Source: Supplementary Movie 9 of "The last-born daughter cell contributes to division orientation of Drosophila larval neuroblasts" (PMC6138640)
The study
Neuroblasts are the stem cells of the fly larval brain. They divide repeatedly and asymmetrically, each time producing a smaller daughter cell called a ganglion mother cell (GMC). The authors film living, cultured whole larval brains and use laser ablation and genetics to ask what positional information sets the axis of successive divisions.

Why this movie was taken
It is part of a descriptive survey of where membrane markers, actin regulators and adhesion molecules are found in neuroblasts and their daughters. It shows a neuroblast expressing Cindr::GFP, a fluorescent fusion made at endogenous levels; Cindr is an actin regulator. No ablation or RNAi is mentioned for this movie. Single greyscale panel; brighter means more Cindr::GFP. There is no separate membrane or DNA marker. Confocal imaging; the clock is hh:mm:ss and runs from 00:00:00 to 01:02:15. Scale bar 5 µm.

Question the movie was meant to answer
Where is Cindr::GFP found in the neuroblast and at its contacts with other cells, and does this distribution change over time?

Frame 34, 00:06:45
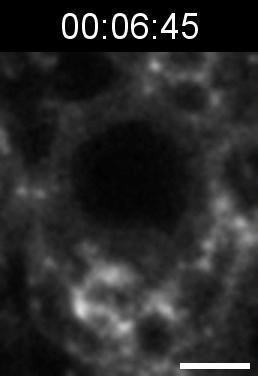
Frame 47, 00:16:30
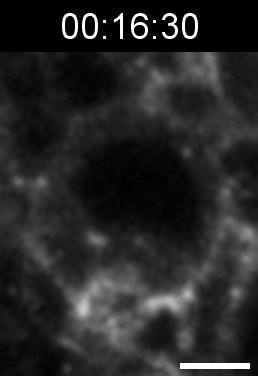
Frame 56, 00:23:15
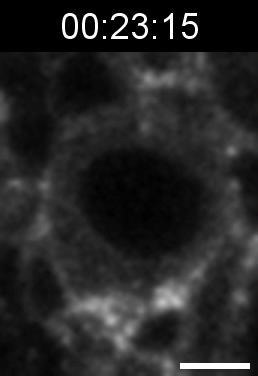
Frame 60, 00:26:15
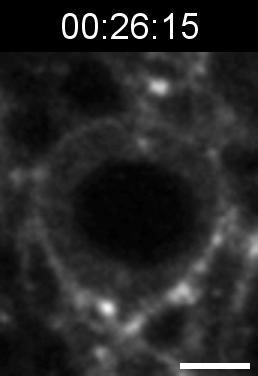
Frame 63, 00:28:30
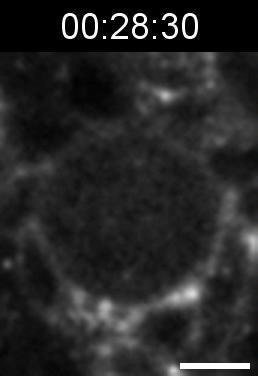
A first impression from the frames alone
Cindr knobs at the GMC contact are followed by isolated puncta deep in the neuroblast, possibly uptake from the sister interface. Seen: knobs rise from the interface around 07:30-09:45. A row of puncta lies about 3 µm inside at 12:45, two clear spots at 15:00, and one or two at 18:00-21:45. Known: CIN85/CD2AP-family adaptors act in receptor endocytosis as well as actin regulation, and Notch-type signalling at sister contacts can involve endocytosis. Inference: some puncta could be endosomes, or bits of GMC membrane taken up by the neuroblast, rather than only tips of folds crossing the plane. That would make the interface a site of material exchange. No pinching off was resolved, and one spot could be the inactive centrosome.

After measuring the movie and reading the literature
Cindr dots inside one neuroblast; uptake untested
In one filmed fly neural stem cell, bright Cindr dots appear in the cytoplasm near the daughter-cell contact about 6 to 16 minutes before mitosis; they are real, but may be tips of known membrane tubes, a centrosome or small vesicles, and nothing shows material taken from the daughter.

First, what is missing: Movie 9 has one plane and no membrane, centriole or endosome channel, so uptake cannot be tested; and the one check I could make of pre-mitotic shedding, in Movie 8, came out against it.

The puncta themselves are real in this one cell. Between 12:45 and 22:30, usually one to three compact Cindr::GFP spots stand between the old GMC contact and the nucleus, up to 3.1 µm from the bright interface and 4.5-11 robust SD above local texture; inverted contrast gives none in these frames. They follow knobs on the interface tuft. They are scarce in the first 8 minutes (0.09 per frame against 1.29) and recur late in the second interphase.

The paper already shows that the neuroblast grows tubes from this interface into its own cytoplasm, that Cindr coats them, that they vanish in prophase, and that Cindr marks centrosomes. In the single z-stack of Movie 8, three spots isolated at -2.8 µm join the tuft by -2.0 µm, although two small outlying spots were not shown to join. Isolation in one plane is therefore not detachment. In Movie 9, 6 of 18 testable spots keep a bridge above control; 10 of 18 have almost none, and six bright spots could not be tested. Later spots have a second candidate identity: detections in 6 of 9 frames, weak at the end, finish opposite the apical centrosome just before envelope breakdown, and Asl::YFP spots occur in the same region in Movie 2. Three spots at once cannot all be centrosomes.

Vesicles remain the main rival. PH::GFP shows isolated puncta in 17 of 46 distinct Movie 8 frames, and PMC8174105 notes occasional vesicle-like membrane signals. Interface area falls as Cindr puncta appear, and tubular endocytosis during protrusion retraction is known elsewhere, PMC3753550. But the Movie 8 puncta are mainly mid-interphase and absent from frames 38-51, when its tuft shrinks and the cell rounds, so a general pre-mitotic link is not supported.

Uptake of GMC membrane has no evidence: the fusion is endogenous in both cells. The nearest documented event is midbody internalisation in 17 of 51 cycles.

Conclusion: observation confirmed in 1 of 1 Cindr cell; tips plus basal centrosome favoured, vesicles not excluded, sister-material exchange unsupported. What is new is small: isolated basal Cindr puncta and their timing. Volumetric Cindr::GFP with membrane, Asl and Rab5 markers would decide.

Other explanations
1. Detached neuroblast vesicles or endosomes: about 30%. For: up to three at once, deep, weakly linked; isolated PH::GFP puncta in 17 of 46 distinct frames of Movie 8 (48 frames scored, the last ones being repeats of the 02:37:30 hold). Against: no pinch-off, no endosome marker, and PH puncta in Movie 8 could also be out-of-plane tips.
1a. The narrower version, shed while the tuft is dismantled before mitosis: about 18%, inside rival 1. For: in Movie 9 bright interface area falls from 2278 px (frame 38) to 1058 (52) to 176 (63) as puncta appear (focus and cell shape confound this). Against: in Movie 8 no puncta are scored in frames 38-51, the window in which that neuroblast's tuft shrinks and the cell rounds; before its first mitosis only frame 9 has any apart from a spot in frame 6 close to the cortex. PH puncta are mainly mid-interphase there.
2. All puncta are centrosomes: about 4%. Three at once is too many, and the apical centrosome is not convincing in plane before about 18-20 min.
3. GMC membrane, or a midbody remnant, taken into the neuroblast: about 3-4%. Endogenous Cindr::GFP is in both cells, so origin is unreadable. The source reports midbody internalisation in 17 of 51 cycles, but no midbody marker is in Movie 9.
4. Noise, drift or splice: under 1%.

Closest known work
Nearest, PMC6138640 (source, opened): same cell type, tubes, Cindr on tubes and centrosomes, midbody internalisation. Left as new: only the isolated basal Cindr puncta and their timing, in 1 cell.
PMC8174105 (opened, passages): super-resolution neuroblast membrane; extensions, progeny contacts, and 'small vesicle-like signals' occasionally seen with FP-PH and FP-farnesyl. Differs: no Cindr, no timing or origin.
PMC3753550 (opened, passages): villous protrusions retract by tubular endocytosis giving Rab5 endosomes that move inward. Same kind of process as rival 1a; different cell and proteins.
PMC5678704 (opened, passages): Cindr in eye epithelium; no neuroblast puncta in the passages read.
PMC4096430 (abstract only): CIN85 in EGFR endocytosis.
PMC5467175 (abstract only): Notch/Delta in Sara endosomes in sensory precursors.

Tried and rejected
Unmasked spot detector: many hits on cortex and interface; replaced by a check. Apical-spot search before frame 49 mostly hit the window edge; not used. First Movie 8 z-component test returned nothing because of its size and position filters; redone in a check, where one small separate spot at (79-80,253) stays apart at -2.0 and -1.6 µm and another at (79,207) appears only at -2.8, so not every spot in that stack was shown to join the tuft. Tracking of 12:45-19:00 spots rejected: candidate steps of 1.5 µm or more per 45 s are ambiguous. Movie 2 spots over bright membrane not attributed to the neuroblast. Movie 1 too coarse. Pre-mitotic shedding tested against Movie 8: came out against.

